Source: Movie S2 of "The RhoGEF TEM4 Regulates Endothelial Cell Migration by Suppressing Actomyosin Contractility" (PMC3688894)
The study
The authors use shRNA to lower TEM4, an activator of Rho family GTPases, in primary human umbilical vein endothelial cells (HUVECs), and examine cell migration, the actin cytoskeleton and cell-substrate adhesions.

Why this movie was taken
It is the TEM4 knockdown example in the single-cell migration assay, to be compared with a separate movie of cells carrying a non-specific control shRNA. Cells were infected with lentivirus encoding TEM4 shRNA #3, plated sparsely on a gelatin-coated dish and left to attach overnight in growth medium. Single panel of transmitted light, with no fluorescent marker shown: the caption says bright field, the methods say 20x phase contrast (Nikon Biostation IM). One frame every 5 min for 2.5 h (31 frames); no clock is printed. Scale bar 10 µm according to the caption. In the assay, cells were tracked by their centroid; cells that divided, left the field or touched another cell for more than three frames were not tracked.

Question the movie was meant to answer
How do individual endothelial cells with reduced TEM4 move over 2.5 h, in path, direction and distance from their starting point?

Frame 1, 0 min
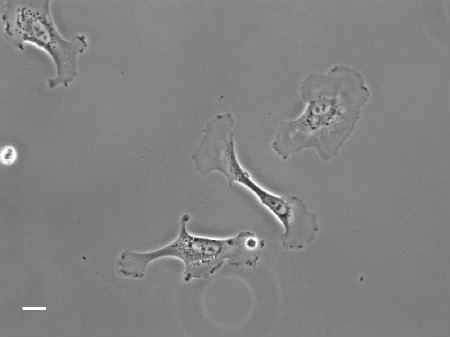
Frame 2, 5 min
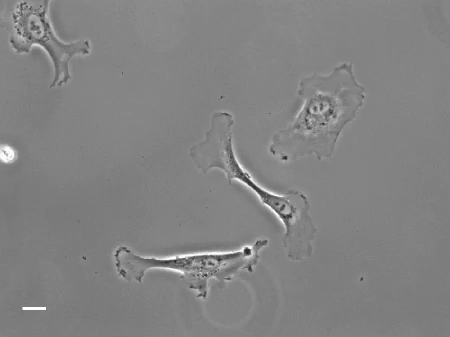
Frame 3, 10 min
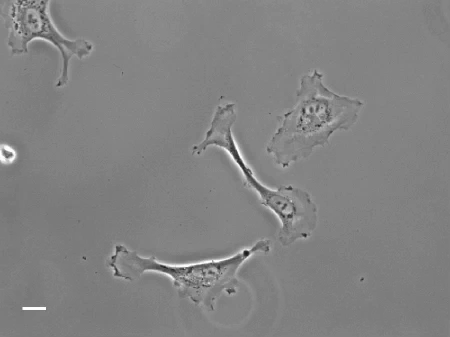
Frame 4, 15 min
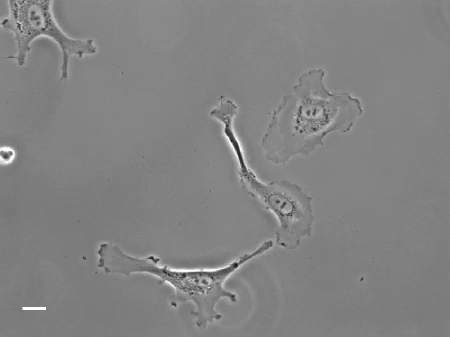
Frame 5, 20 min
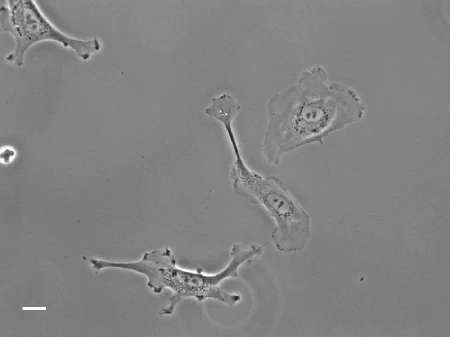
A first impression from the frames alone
Perinuclear granules lie on the future travel side before the cell moves and stay there while lamellae turn over. Seen: from 0 to 30 min most of the multipolar cell's phase-dense and bright granules lie on the side of the nucleus facing away from the bipolar cell. That is before the first large body move at 20-25 min. From about 60 to 95 min they lie below that side, and the later course veers in this direction. Meanwhile lamellae form and collapse all around the cell. The flat cell's granules form a rough ring around its nucleus, and it ends near its start. Known: Golgi, lysosomes and centrosome are often polarised in migrating cells, though not always ahead of the nucleus. Inference: the granules may show an internal axis that outlives individual fronts, so TEM4 loss could unsettle protrusions while leaving this axis intact. The alternative is that the nucleus is held off-centre by the tethers and the granules fill the roomier side.

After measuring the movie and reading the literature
Granules sit off-centre; predicting travel is not shown
In one TEM4-depleted endothelial cell the granules stay on the lower-left side of the nucleus for 2.5 hours while the cell edges come and go, but they do not tell where the cell will go next better than a fixed arrow would.

A migrating endothelial cell usually keeps its Golgi, centrosome and lysosomes to one side of the nucleus. The reader proposed that in a TEM4-depleted cell granules mark the travel side before the body moves. The decisive test came out against this: once past movement and cell shape are known, granule side improved the forecast more than time-shifted copies of itself in 1 of 7 cells, and that one was a control. Neither of the two knockdown cells passed.

The asymmetry itself is real. In the multipolar cell granules are visible below and left of the nucleus. The automatic vector has resultant 0.79 at 140 deg; unblinded hand marks stay within 124-194 deg in 31 of 31 frames and agree with it (median cosine 0.95). A clean fixed speck does not drift. Fronts come and go throughout.

The timing is not as described: the nucleus drops 25 px in the first 10 min, so the cell was already moving.

In this cell past movement fits slightly better than future (0.58 against 0.41 at 10 min), but the paired intervals include zero, so no order is shown. A fixed arrow does as well, as do 72% of time shifts. A constant direction in one cell whose net path ran that way is a sample of one. Across cells past wins in 3 of 7 at 10 min, so I make no claim that granules follow.

Shape is the plainest account, and it is partial. Granules point with the roomier part of the cell (cosine 0.75) here, but only 0.15-0.58 in five others and 0.85 in one, and room does not forecast this cell better than granules do. That shape causes the placement is inference.

Evidence for a leading axis exists in NS right: 0.43 future, -0.04 past at 10 min, better than every time shift, 12 of 15 turns. Marking error creates just such a lead (+0.30 to +0.61 with jitter), and its neighbour gives 6 of 14 turns. RhoC top and one Y-27632 cell also beat shifts on future alignment at 10 min, but not once past and room are included.

Lasting asymmetry occurs in 2 of 2 control cells on Y-27632, so TEM4 loss is not needed for it. Figures 2, 4, 8, S1 and S5 do not measure organelle position. In labelled RPE1 cells the nucleus-Golgi axis aligns with movement without predicting it. What remains new is small: one knockdown cell with steady granules.

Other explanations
1. Internal axis that leads movement, outliving fronts: about 18%. For: steady hand direction. NS right: future 0.42-0.43 at every interval, past 0.12 to -0.04, no time shift as good; paired interval excludes 0; gain beyond past and room R2 0.10 to 0.30 at 10 min, no shift as good; 12 of 15 turns. RhoC top (all intervals) and Y-27632 right (10 min) also beat time shifts on future alignment alone, so 3 of 7 cells do at 10 min, but in both past alignment is as high at 10 min (0.59, 0.50) and the gain beyond past and room does not beat shifts (0.20, 0.71). Y-27632 right: 5 of 5 turns. Against: 6 of 7 cells fail the combined test; turns 6 of 14 (NS top), 3 of 6 (flat), 2 of 5 (RhoC). Nucleus-marking error manufactures a lead: 2.5 px of added jitter raises future minus past in NS right from +0.30 to +0.61 and in the flat cell from +0.03 to +0.74 at 5 min. Skipping a frame leaves NS right at 0.31 vs -0.06. One of seven could also be chance.
2. TEM4 loss unsettles fronts but spares the axis: about 4%. Not testable with 2 knockdown cells from one movie against 2 NS cells from one movie.
3. Detection artefact making the asymmetry: about 5%. Granules are visible by eye, and hand and automatic vectors agree.
A constant axis that happens to match the net path of one cell cannot be told from a steering axis: that is a sample of one.

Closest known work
PMC8963884 (opened; eLife 2022), nearest. RPE1 cells: nucleus-Golgi axis aligns with movement (-10 +/- 33 deg, 17 cells); the initial axis does not predict the escape direction (36 cells); trafficking follows protrusions by about 20 min. Same: an off-centre organelle axis aligned with movement but not shown to instruct it. Differs: labelled Golgi, other cell type, no TEM4 loss; my data do not establish a delay. Left as new: only that unlabelled granules in one TEM4-depleted HUVEC keep their side for 2.5 h.
PMC8534269 (opened; Cells 2021): autophagic organelles and lysosomes lie ahead of the nucleus in migrating HEK-HT cells, fairly stable over 120 min. Differs: line patterns, Ras.
PMC5898915 (opened; eLife 2018): Golgi and centrosome orientation in HUVECs; centrosome not required for polarity. Differs: wound and sprout assays.
PMC7593626 (abstract only): syndecan-4 loss disturbs organelle polarity in myoblasts.

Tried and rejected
My first submission said that granules follow past movement rather than lead; the counts (3 of 7 cells at 10 min) and the paired intervals do not carry that, so it is withdrawn. It also left out RhoC top and Y-27632 right beating time shifts; now reported. First detector picked up halo edges, replaced by a blob filter. Whole-cell centroid unusable, masks merged with neighbour or halo; 45 px disc used. Bipolar cell (contacts) and S8 (faint granules, one cell with two nuclei) not measured. S3 and S9 decode to 16 frames, so intervals are in frames, not minutes. Positive control: the combined test detects a lead in NS right, so it can find one. Needed but not possible here: organelle markers, many solitary cells per condition, movie before the first frame.

